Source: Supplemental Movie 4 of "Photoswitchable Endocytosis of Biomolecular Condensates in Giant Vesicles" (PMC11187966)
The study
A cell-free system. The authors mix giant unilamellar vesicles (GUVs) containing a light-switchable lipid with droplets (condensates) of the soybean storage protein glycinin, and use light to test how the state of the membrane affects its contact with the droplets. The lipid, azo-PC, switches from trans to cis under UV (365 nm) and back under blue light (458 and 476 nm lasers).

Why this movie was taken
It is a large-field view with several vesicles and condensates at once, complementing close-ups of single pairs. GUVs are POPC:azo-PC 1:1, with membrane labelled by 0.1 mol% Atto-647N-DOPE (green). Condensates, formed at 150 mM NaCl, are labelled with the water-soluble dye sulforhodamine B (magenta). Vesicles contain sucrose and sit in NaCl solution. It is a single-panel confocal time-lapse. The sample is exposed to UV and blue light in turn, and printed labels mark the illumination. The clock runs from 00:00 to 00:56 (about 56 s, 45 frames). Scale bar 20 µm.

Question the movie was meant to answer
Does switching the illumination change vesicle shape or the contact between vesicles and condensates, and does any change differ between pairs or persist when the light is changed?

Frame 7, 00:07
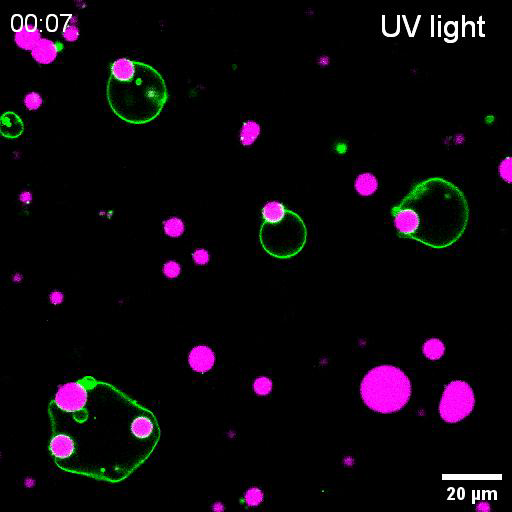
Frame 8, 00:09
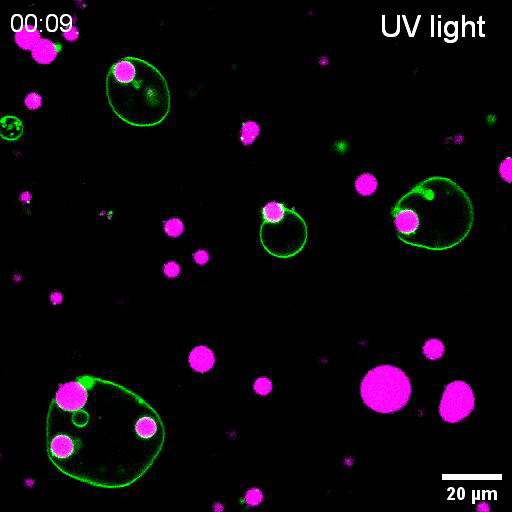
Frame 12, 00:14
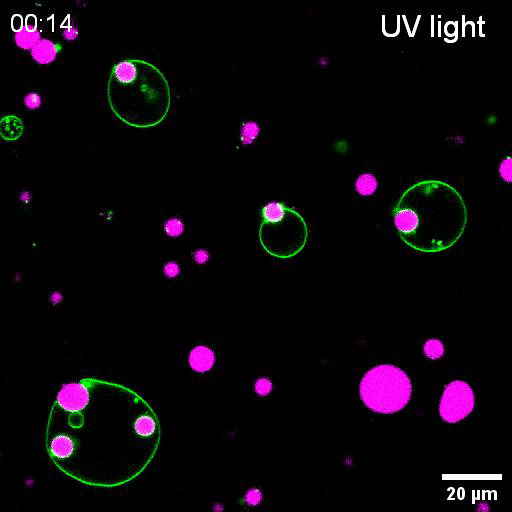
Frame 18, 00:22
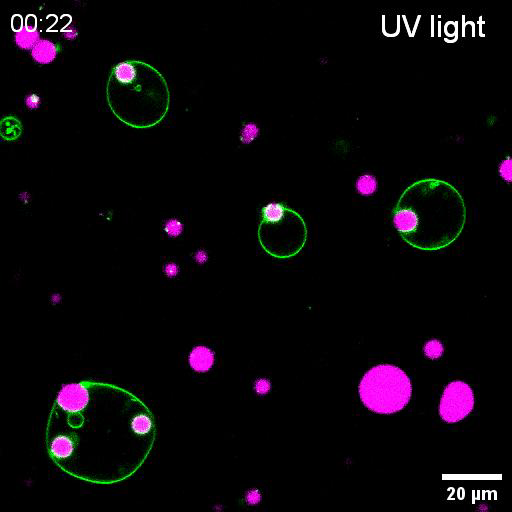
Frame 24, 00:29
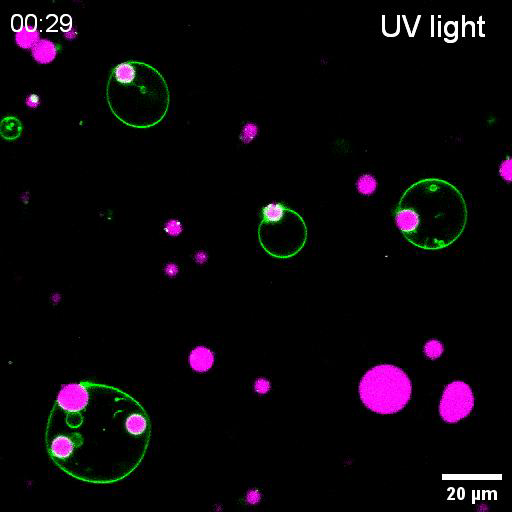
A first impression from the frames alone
The middle vesicle wraps its droplet like a phagocytic cup, without drawing it in. From 00:07 to about 00:22 the membrane signal climbs both flanks until only a narrow outer gap is bare. The droplet centre stays near the vesicle contour throughout, and the droplet-vesicle spacing hardly changes. The other fast droplets come to lie inside the outline. Covering the outer face of a droplet that is not inside needs a folded-back (double) membrane lip or adhering flattened tubules. The bright, thick, somewhat patchy rim would fit that. In other work, nanotubes adhering to condensate droplets can turn into double-membrane sheets. The notes treat this pair only as slower, but it may be a different wrapping geometry, with its own slow rate.

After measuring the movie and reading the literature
Small vesicle's membrane overhangs a droplet left outside
Under UV, one small vesicle (1 of 5 scorable droplets in the movie) spreads bright membrane over the part of a protein droplet that still sticks out of it; whether that membrane is doubled was not tested, and the later slow closing of the gap cannot be separated from a focus shift.

The decisive tests, a fast z-stack, super-resolution or a dye in the vesicle interior, cannot be run on this movie. Whether the membrane over the droplet is doubled is therefore untested, and the brightness proxy came out against a clean answer.

When UV expands the light-sensitive membrane, several droplets sink into their vesicles. The smallest, middle pair differs. In one frame of UV the membrane-bright part of its droplet rim grows from 159 to 261 degrees, and then to 279 and 294, where the overlap of vesicle and droplet circles predicts 140, 149 and 154. The droplet centre stays on the vesicle contour (distance/R 1.02 at frame 8, 1.00 at frame 10). Of five scorable droplets, only this one combines so wide an arc with penetration of 1.0 or less. Wide arc alone is not unusual: the top-left and one bottom-left droplet show it as well, with deeper penetration. 'Without drawing it in' is too strong, since spacing falls 6% and penetration rises from 0.73 to 1.0.

The slow phase is weak evidence. While the arc closes to 360 degrees, free droplets shrink and the largest grows, so the focal plane is moving. Some shift is already likely at frame 8; frame 7 is the cleanest point. Green inside the wrapped droplet rises in step.

Flank brightness is 1.7 to 2.5 times the free contour, but that contour dims by a third under UV, and the flank is only 1.05-1.15 times the droplet's inner face.

A smooth constant-volume model needs 27% more area to engulf this droplet, against 15-17% for two deeper pairs; the paper measures 18%. This fits its stopping short, but the same model predicts a much deeper plain wrap (1.76). A complete double lip would cost 28-36%, or 19-25% after a rough volume correction. A patchy fold or adhering tubes is affordable, but inferred.

Blue light reverses most of the arc within two frames, though it ends at 186-192 degrees, not 159.

Among five other movies opened, one, S3, shows a similar state in passing, with discrete outer patches before full uptake; none shows it lasting. Figure S4a arrows this very pair simply as engulfed. Double-membrane sheets at droplet interfaces inside vesicles are published. What remains is one pair, one slice, with ordinary partial engulfment seen off-centre still a serious rival.

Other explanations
1) Ordinary partial engulfment in an off-centre section, with blur from a wrapped cap just off-plane: about 30%. For: single slice; focal shift already perhaps 2-3 px at f8; green inside the droplet rises; apparent volume not conserved; the paper warns about off-axis sections. Against: the f7 jump; for a truly spherical vesicle no slice places a wrapped droplet outside the outline.
2) Lipid tufts or patches already on the droplet that brighten or spread under UV: about 15%. For: faint tufts before UV; discrete outer patches in S3; incomplete return after blue. Against: prompt large reversal; most free droplets lack it.
3) Dye bleed, gain or saturation as sole cause: under 5%. Against: free-droplet green mostly near 10. For: iso_A rim and iso_B interior do rise.
4) A separate slow wrapping rate: not supported; the slow phase coincides with focal shift, and top-left, at 360 deg by f8, brightens likewise later. Not strictly excluded.

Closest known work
Nearest opened: PMC11187966 (source), same pair, called engulfed. Left as new: only the description that, in 1 of 5 scorable droplets, the bright arc extends 120-140 deg beyond the circle-overlap cap while the centre stays on the contour.
PMC11214096 (opened, passages): nanotubes flatten into double-membrane sheets at condensate interfaces, by STED. Same: excess membrane laid as a double sheet on a droplet interface. Differs: inside the vesicle, dextran/PEG, osmotic deflation; there doubling is shown, here it is not.
PMC9354246 (opened, passages): liposomes envelop coacervates within seconds; partial wrapping modelled. Differs: no double lip in the passages read.
PMC10203268 and PMC9899248 (listings only): glycinin remodelling; simulated droplet engulfment pathways. Not opened, so overlap is not excluded.

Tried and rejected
Twofold-brightness test: does not decide, and flank/inner-face of 1.05-1.15 counts against it. Slow wrapping rate: confounded by focal shift. Excess arc as a unique mark: rejected, top-left and BL1 exceed it too. My earlier statement that the f7-8 jump precedes most of the shift is narrowed to f7. First crops missed the droplet and the saturation check covered only its lower part. BL2 tracking failed in f7-10. Frames 34-37 have changed gain, used only for timing.

